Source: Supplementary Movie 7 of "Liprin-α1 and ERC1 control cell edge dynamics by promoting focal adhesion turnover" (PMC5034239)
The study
The authors use siRNA silencing and deletion mutants in cultured cells on fibronectin to ask what liprin-α1 and ERC1 do at the cell edge, in focal adhesions and in membrane traffic.

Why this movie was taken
To look at Rab7-positive endosomes in living cells lacking either protein. COS7 cells were cotransfected with GFP-Rab7 (green, endosomes), mCherry-Zyxin (red, focal adhesions) and an siRNA. Three cells are shown side by side, labelled siLUC (luciferase, control; left), siLiprin (liprin-α1; middle) and siERC1-1 (ERC1; right). The written legend swaps the middle and right treatments; the labels in the frames are followed here. Upper row: merged colours. Lower row: the green Rab7 channel alone with inverted contrast, so dark means more signal. Live TIRF imaging, which shows only about 90 nm next to the ventral (bottom) membrane. One frame every 2 s for about 3 min; no clock is printed. Scale bar 20 µm.

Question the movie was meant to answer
Where are Rab7-positive structures at the bottom of the cell, how do they behave over time, and do the three conditions differ?

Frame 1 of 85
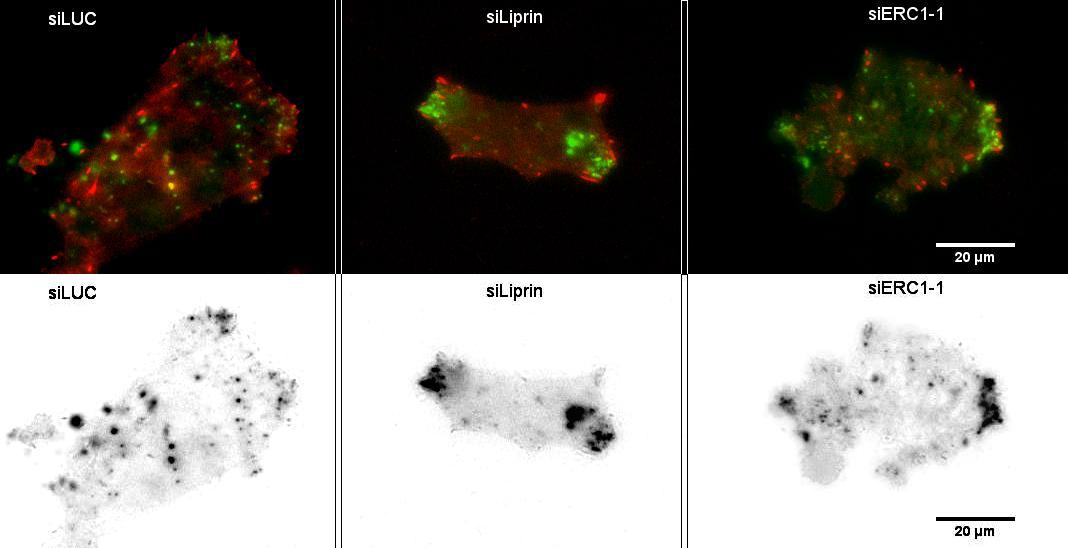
Rab7 is a small GTPase that marks late endosomes, the compartments that sort internalised cargo toward lysosomes. Through RILP it recruits dynein and through FYCO1 kinesin (PMC6331085), so these organelles normally shuttle along microtubules between the cell centre and periphery. Zyxin marks focal adhesions, where integrins bound to fibronectin couple to actin. In other work, liprin-α1 and ERC1 assemble at the protruding edge of migrating cells and near focal adhesions in COS7 cells (PMC6753080); the experiment asks whether losing either one changes where Rab7 endosomes gather and how they move. TIRF reports only organelles lying close to the ventral membrane, so a missing endosome may simply sit higher in the cell.

In the control cell, Rab7 endosomes are mostly separate and spread across the base, with a small cluster at one margin and several among the zyxin adhesions of the edge. The liprin-α1-depleted cell gathers nearly all its distinct endosomes into dense clusters toward its two adhesive ends, the largest set several micrometres back from the tip, and only diffuse Rab7 fills the middle. The ERC1-depleted cell packs endosomes into a band along one adhesion-rich edge, with a smaller group opposite and scattered puncta between. Such clustering could reflect outward transport, poor retrieval or trapping near the membrane; a still frame cannot separate these, and each condition is a single cell.

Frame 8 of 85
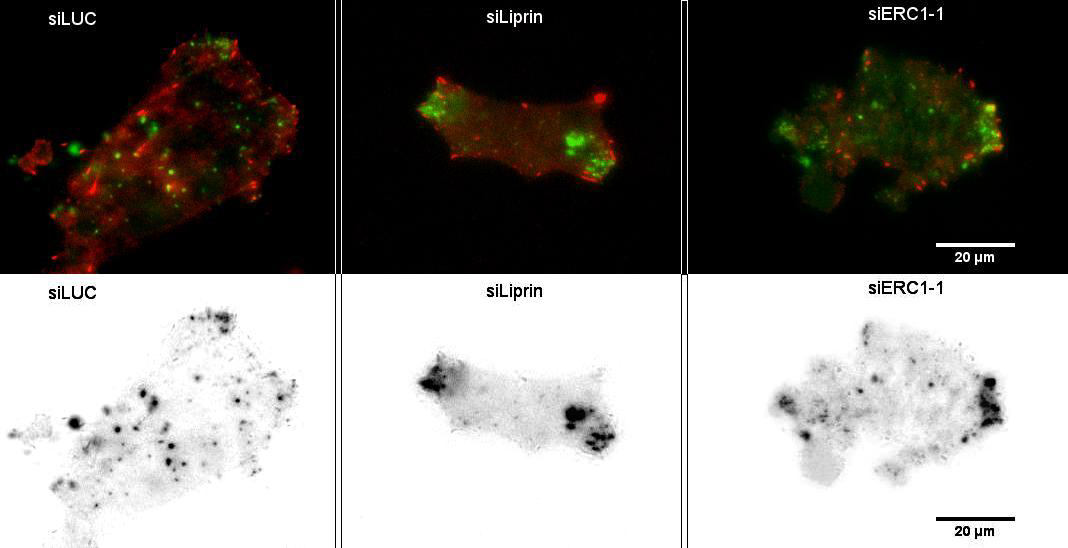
In the control cell, individual Rab7 endosomes move or change their distance from the ventral membrane within seconds, while the overall scattered distribution stays the same. A faint, thin Rab7 line runs between a pair of large endosomes and the cell interior, and a small punctum appears at its inner end. The line lies along an elongated zyxin adhesion, and similar fine lines trace other long adhesions, so it is more likely a signal tied to the adhesion margin, such as membrane Rab7 or stray zyxin light, than an endosomal tubule or a microtubule track. The punctum may therefore have settled beside the adhesion. Several puncta in the file near the adhesive edge dim without an obvious sideways path, so they may have lifted out of the thin TIRF layer. The largest endosomes hardly move.

The depleted cells keep their endosomes in the same clusters. The ERC1-depleted band rearranges locally, with a compact mass separating at one end, and the liprin-α1-depleted clusters shift only slightly; neither visibly disperses inward. Zyxin adhesions are essentially unchanged. Over 14 s this fits retention where the clusters lie, but crowding could hide exchange of individual endosomes.

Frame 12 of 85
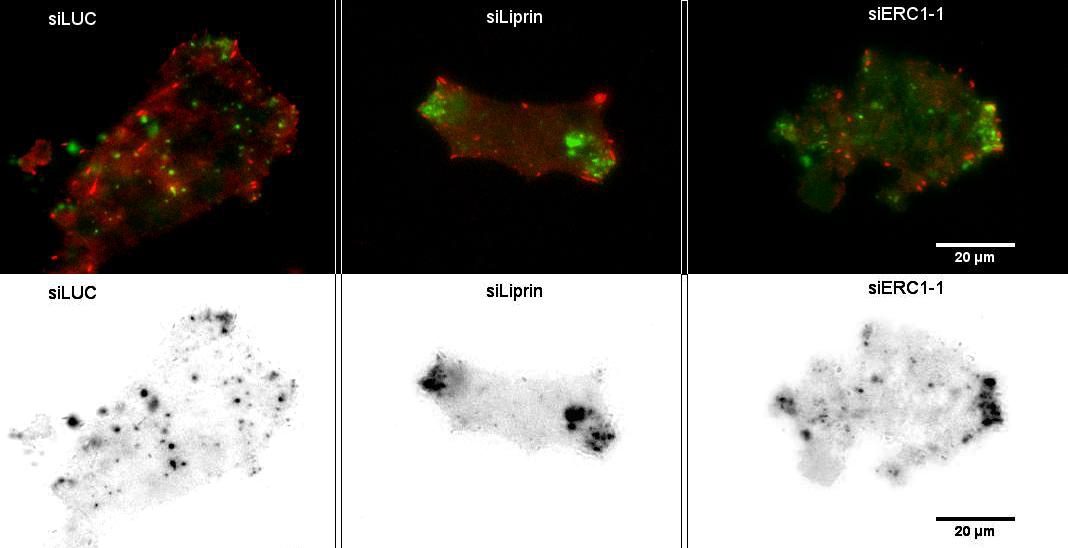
In the control cell, the late endosomes keep exchanging with the ventral layer while the population stays dispersed. One endosome of the large pair becomes broader and fainter as its neighbour stays compact, which suggests it is lifting off the membrane. A blurred endosome gradually comes into view on the pair's outer side, and a small punctum appears on the inner side and persists, so both probably descended into the TIRF layer. The small punctum at the end of the adhesion-aligned Rab7 line stays put, and so does the line, as expected of a signal fixed to the adhesion and not of a carrier in transit. In the central file, a large endosome shifts about 1.3 µm toward a small one that holds still, and it elongates where it meets another small one; tethering, fusion or simple overlap would look alike.

Neither depleted cell releases a visible stream of endosomes: the liprin-α1-depleted clusters and the ERC1-depleted edge band hold position beside stable zyxin adhesions. This continues to fit retention, without showing what holds them there.

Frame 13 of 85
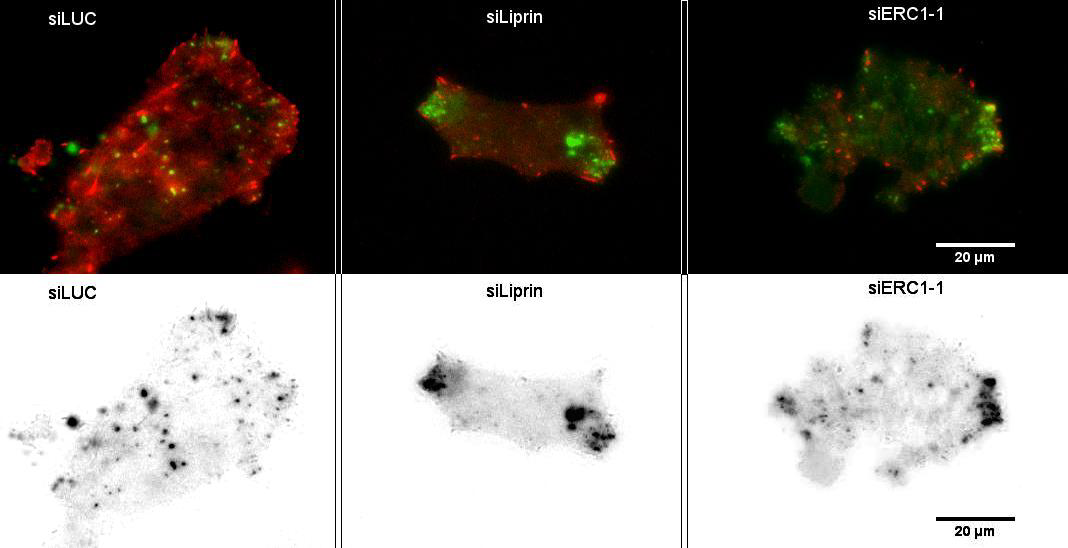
The control cell keeps its late endosomes dispersed across the base, with only small local changes in these 2 s. A faint Rab7 punctum becomes distinguishable beside one endosome in the central file. It probably came from just above the ventral layer or moved in from a neighbour, but one frame cannot tell these apart. The large pair and the cluster at the cell margin stay in place, so the mobile fraction is still the small endosomes.

Zyxin brightens across the whole control cell, in adhesions and cytoplasm together, while the adhesions keep their shape and position and Rab7 does not brighten with it. Recruitment would favour the adhesions over the cytoplasm, so this is most likely a change in excitation or detection, and it does not show adhesion growth or new endosome–adhesion contact.

Neither depleted cell visibly changes its peripheral Rab7 clusters, which extends the evidence for retention only slightly.

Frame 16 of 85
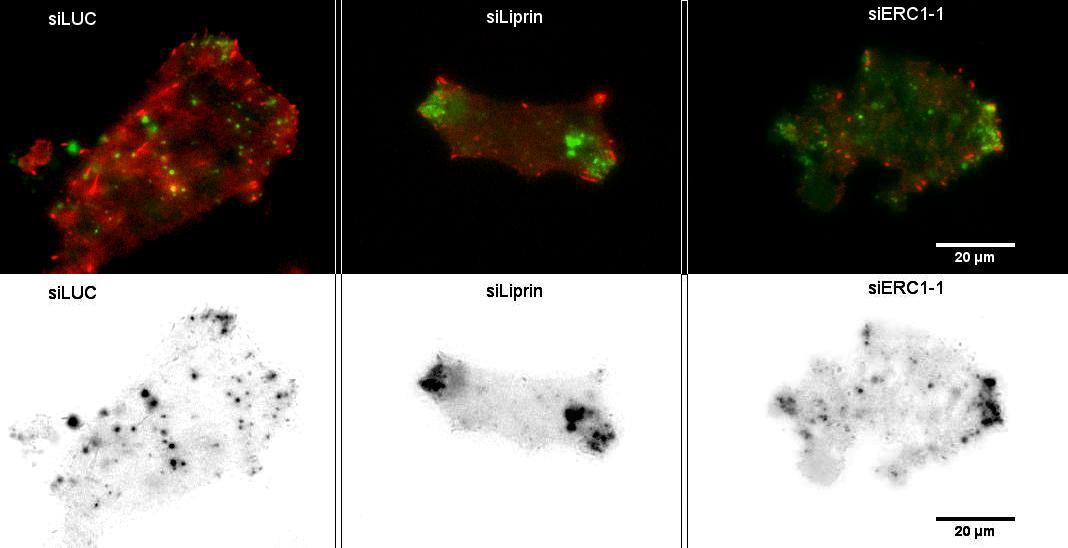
In the control cell, the ventral late endosomes shift mainly in height rather than place. The inner member of the large pair, broad and faint before, becomes compact and bright again without moving sideways, so it probably dipped away and came back, as a tethered organelle could. The blurred endosome on the pair's outer side also brightens, consistent with continued approach to the membrane. No endosome makes a clear long-range run in these 6 s, and the population stays dispersed.

Zyxin stays brighter across the whole control cell: it slips by only about 5% in adhesions and 13% in the cytoplasm, and both remain well above their level before the jump. A lasting step with unchanged adhesion shape, followed by slow fading, fits a changed detection or display level with bleaching. It does not fit adhesions that grew and then shrank.

In the liprin-α1-depleted cell, the largest Rab7 mass becomes more lobed, so it is probably several endosomes jostling within the cluster. Neither this cluster nor the ERC1-depleted band visibly disperses inward: its endosomes can rearrange yet stay gathered.

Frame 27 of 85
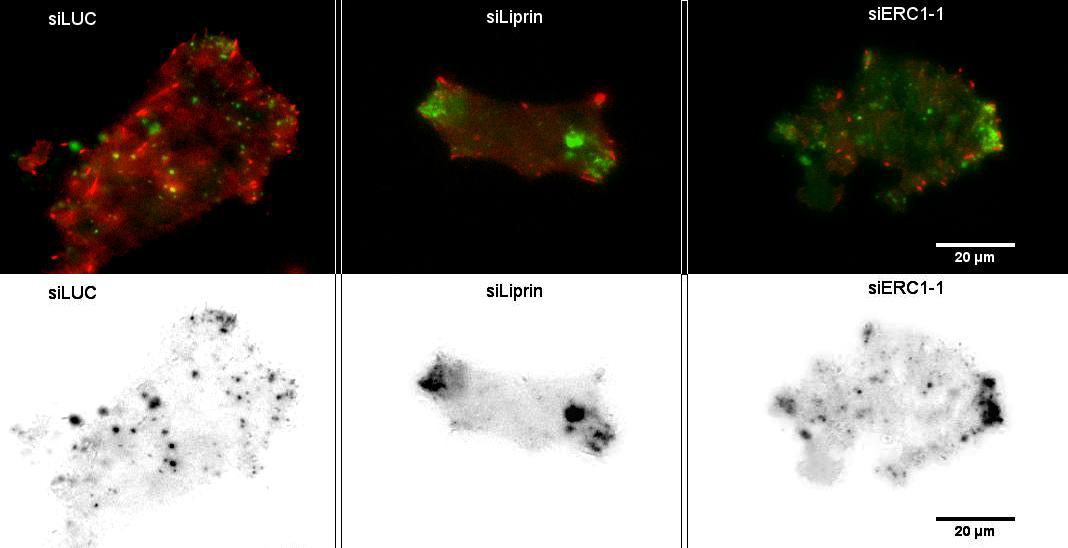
A control late endosome moves sideways into a larger neighbour. In the central file, a small endosome that had stood still travels about 2.7 µm within 6 s and joins the large one, which is the clearest lateral movement so far; within 2 s a small punctum emerges on the large one's other side and persists. That sequence fits passing or brief contact as well as fusion followed by budding, since the two cannot be told apart while they overlap. Elsewhere the endosomes keep taking turns at the ventral membrane. The outer member of the large pair fades in place while the inner one stays compact, so each has now dimmed in turn, which fits independent movement in height better than bleaching. A blurred endosome nearer the margin sharpens, fades and sharpens again, as if bobbing on a tether. The population remains scattered.

In the liprin-α1-depleted cell, the lobed Rab7 mass draws into one compact body while the endosomes beyond it, toward the cell tip, grow fainter. They have probably packed together or shifted in height, but fusion is possible. The ERC1-depleted band also becomes more continuous in its lower part. Neither cell sends a visible stream inward, and zyxin adhesions stay put, so the clusters are internally dynamic yet retained.

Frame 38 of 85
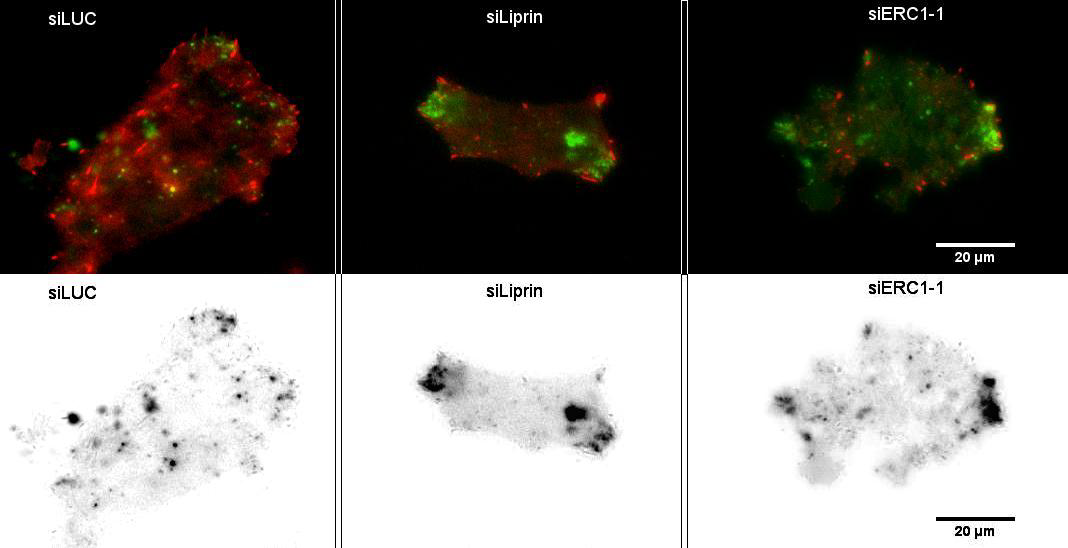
The control cell's late endosomes stay dispersed and keep moving in and out of the ventral layer. The inner member of the large pair is compact for the first 4 s, then broad and faint within another 4 s. By the end it has sharpened again into an irregular, lobed group, so it may be several docked endosomes turning over one another rather than a single organelle; remodelling of one body is also possible. Two small endosomes deeper in the cell dim near their original places, while a blurred one appears beside the marginal endosome and persists. Both changes fit vertical movement better than a long run.

In the liprin-α1-depleted cell, the recently compact Rab7 mass regains an uneven outline and separate puncta show at the opposite end. That weakens fusion as the reason it compacted and favours reversible packing. The ERC1-depleted cell keeps its edge band, while the opposite group strengthens slightly, without a visible path feeding it. Zyxin adhesions hold position in all three cells, so this local rearrangement needs no adhesion turnover.

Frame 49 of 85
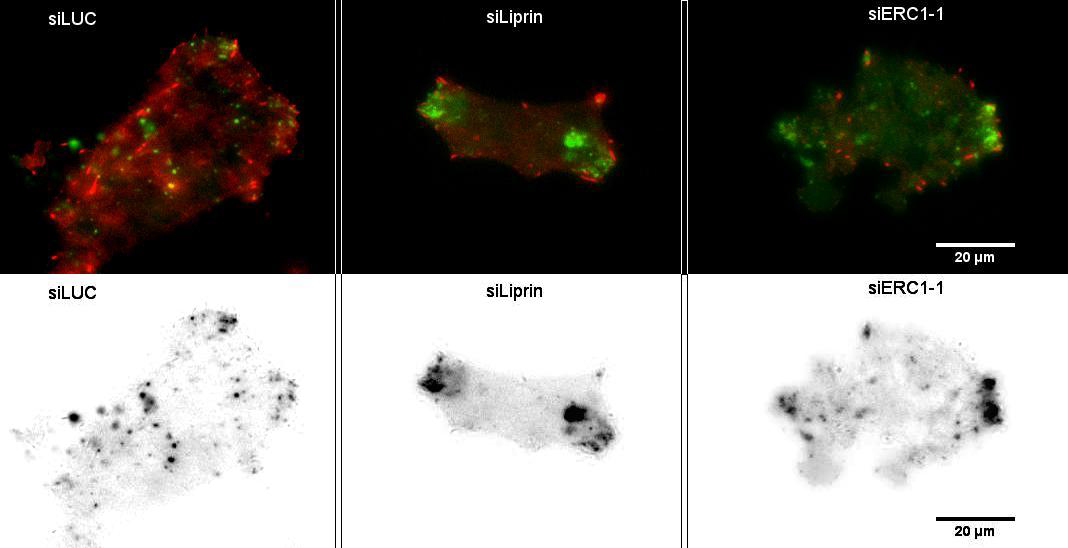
The control cell's late endosomes keep visiting the ventral membrane singly, and one of them shuttles. In the central file, the large endosome slides about 1.6 µm outward over 8 s and then returns at least as far, a short back-and-forth run that opposing motors or a slack tether could produce. Within 4 s a compact Rab7 endosome resolves on the outer side of the lobed group that was the large pair, and it persists there. Deeper in, another brightens over the same 4 s, then weakens and blurs during the next 10 s, as expected of one that comes down, stays briefly and lifts away. The thin Rab7 line below the lobed group stays in the same place along its zyxin adhesion, so it is probably part of the adhesion zone and not a transport carrier. The large marginal endosome holds steady, then dims in the last 8 s, probably by lifting.

In the ERC1-depleted cell, the lower part of the edge band draws into a rounder mass, so the band now reads as two dense bodies with fainter Rab7 between them. A small punctum persists just inward, and for part of the interval a faint, curved Rab7 thread joins it to the band. This may be a tubule or a path for exchange, but no endosome is seen moving along it. The liprin-α1-depleted clusters barely change. Zyxin adhesions persist beside both, so retention still fits, with loose packing rather than permanent fusion.

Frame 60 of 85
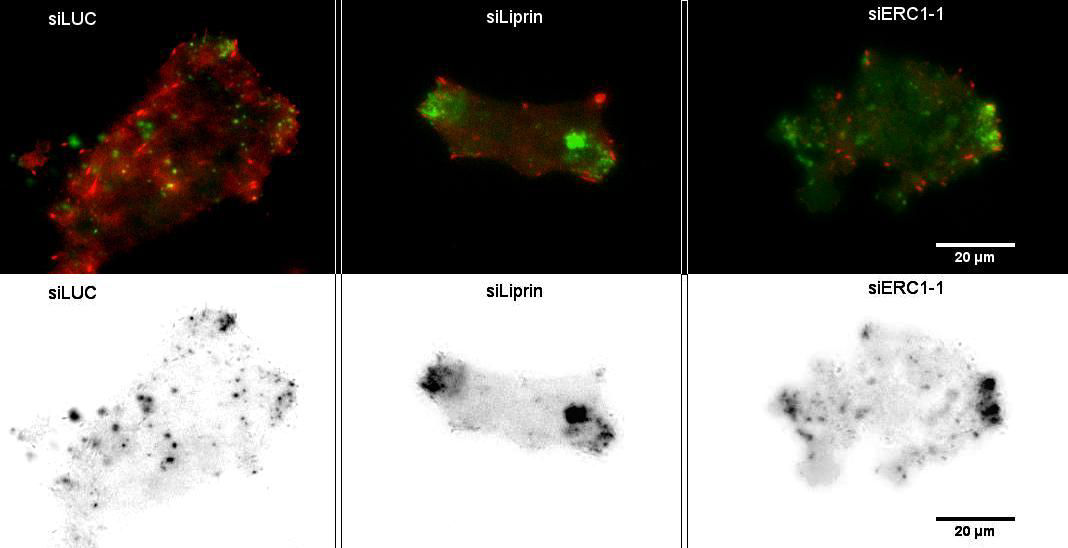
The control cell's late endosomes keep turning over at the ventral membrane while staying dispersed. In the lobed group, the compact outer endosome that had stood out loses its prominence as the diffuse bodies beside it sharpen, leaving several distinct puncta. This supports a docked group of separate organelles moving in height over one remodelling body. Just inward of the group, a small endosome becomes distinct for a few seconds, then fades in place, like a brief visit to the membrane. The cluster at the cell's far margin draws from separate puncta into a tighter group, so control endosomes also gather locally at an edge, but on a smaller scale.

In the ERC1-depleted cell, small Rab7 puncta become distinct in a lower protrusion while the group at its upper tip fades, with no visible track connecting the two sites. The edge band stays put. The liprin-α1-depleted clusters loosen or repack at both ends without dispersing. Adhesions remain stable, so peripheral retention still fits.

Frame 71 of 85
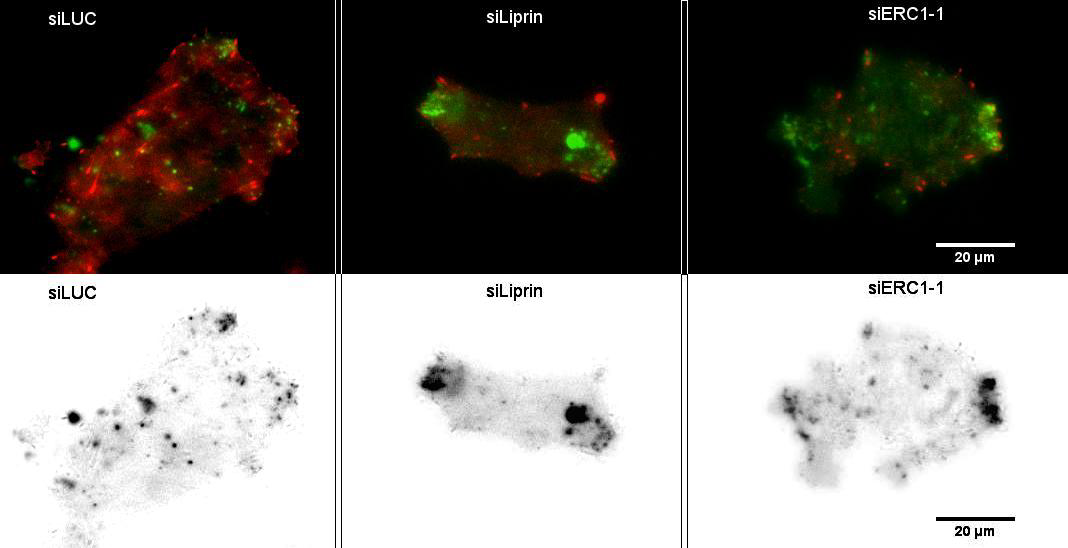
A control late endosome makes a fast sideways run, the clearest movement of the movie so far. The conspicuous Rab7 body at the inner end of the central file sets off at the start of this interval, covers about 2.2 µm in each of the first two 2 s steps, slows, and stops about 5 µm away after 6 s, where it stays. It is caught on the way in successive frames, stretched along its path, so this is lateral transport and not one organelle lifting as another descends. A speed near 1.1 µm/s is of the order expected of microtubule motors, though microtubules are not labelled. The arriving punctum is smaller and dimmer than the starting body, and faint puncta remain near the start, so part of a docked group probably stayed or lifted away. In the last 8 s, puncta near the adhesive edge also draw into a small group. The lobed group blurs, then regains a dense body, again like docking in changing height.

The liprin-α1-depleted mass rounds up, with smaller bodies just below it, while the ERC1-depleted band remains two masses. Each depleted cell shows a faint punctum in its interior, but neither cluster visibly drains inward. Adhesions persist, so retention still fits, though it need not exclude occasional exchange.

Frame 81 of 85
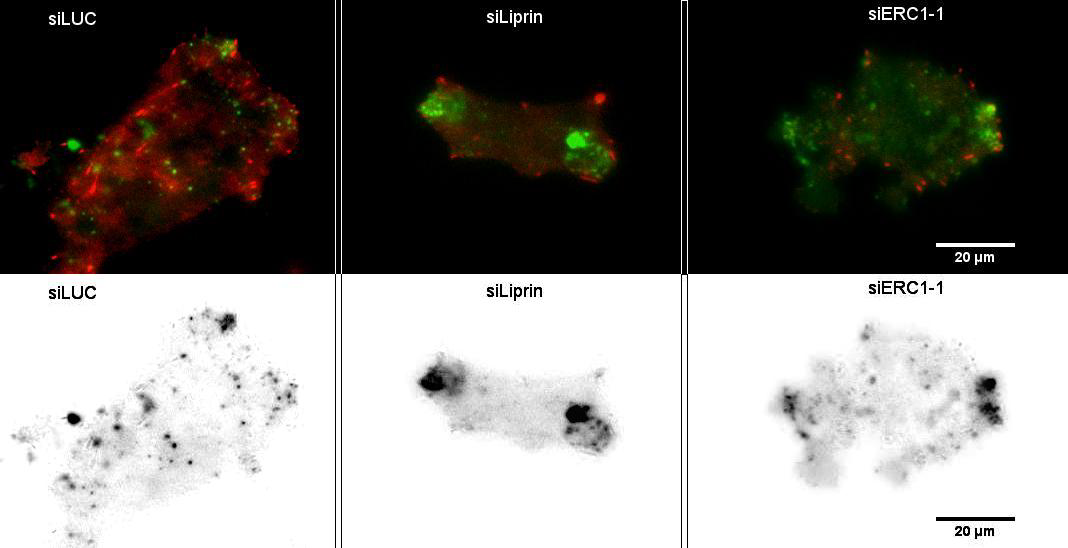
The control cell's late endosomes keep docking singly and leaving, without building a large peripheral cluster. Beside the long zyxin adhesions of one edge, a faint, blurred Rab7 spot sharpens into a compact punctum within 6 s and stays for the remaining 14 s, as expected of an endosome settling onto the ventral membrane. Inside the cell, a hazy group resolves into two persistent puncta, while the lobed group grows more diffuse by the end and a small punctum beneath it disappears within 4 s. The puncta of the central file hold still, and the endosome that made the fast run stays where it stopped.

In the liprin-α1-depleted cell, the rounded mass becomes uneven again and the endosomes below it gather into a fainter, rounded patch, still at the cell tip. The ERC1-depleted band's lower mass loosens into smaller bodies while the upper one stays compact. No inward stream appears and adhesions persist, which again fits retention with reversible packing, although slow exchange could go unseen.

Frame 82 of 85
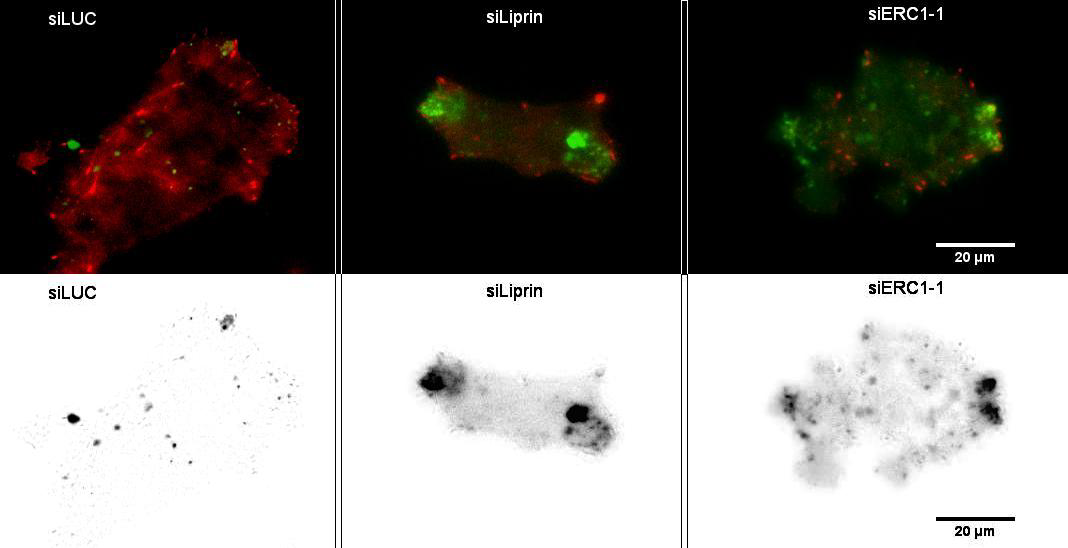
The control cell's late endosomes almost certainly have not left the ventral membrane. Rab7 signal falls across the whole cell within 2 s, in the puncta and the diffuse background alike, while the brighter endosomes keep their places: the central file, the pair near the adhesive edge and the marginal cluster all remain. Bright endosomes lose a similar amount of signal, not a similar fraction, and dim ones drop out altogether. That pattern fits a shifted recording or display baseline better than weaker GFP excitation, and neither mass lifting nor Rab7 leaving membranes would produce it. Zyxin is unchanged in adhesions and cytoplasm, so the cell has not detached. The lost faint puncta should not be counted as departures.

With the haze reduced, the marginal cluster shows one dense punctum beside fainter bodies and the lobed group shows separate bodies, which supports docked, distinct organelles. The depleted cells show no such drop and keep their clusters, with no visible release inward.

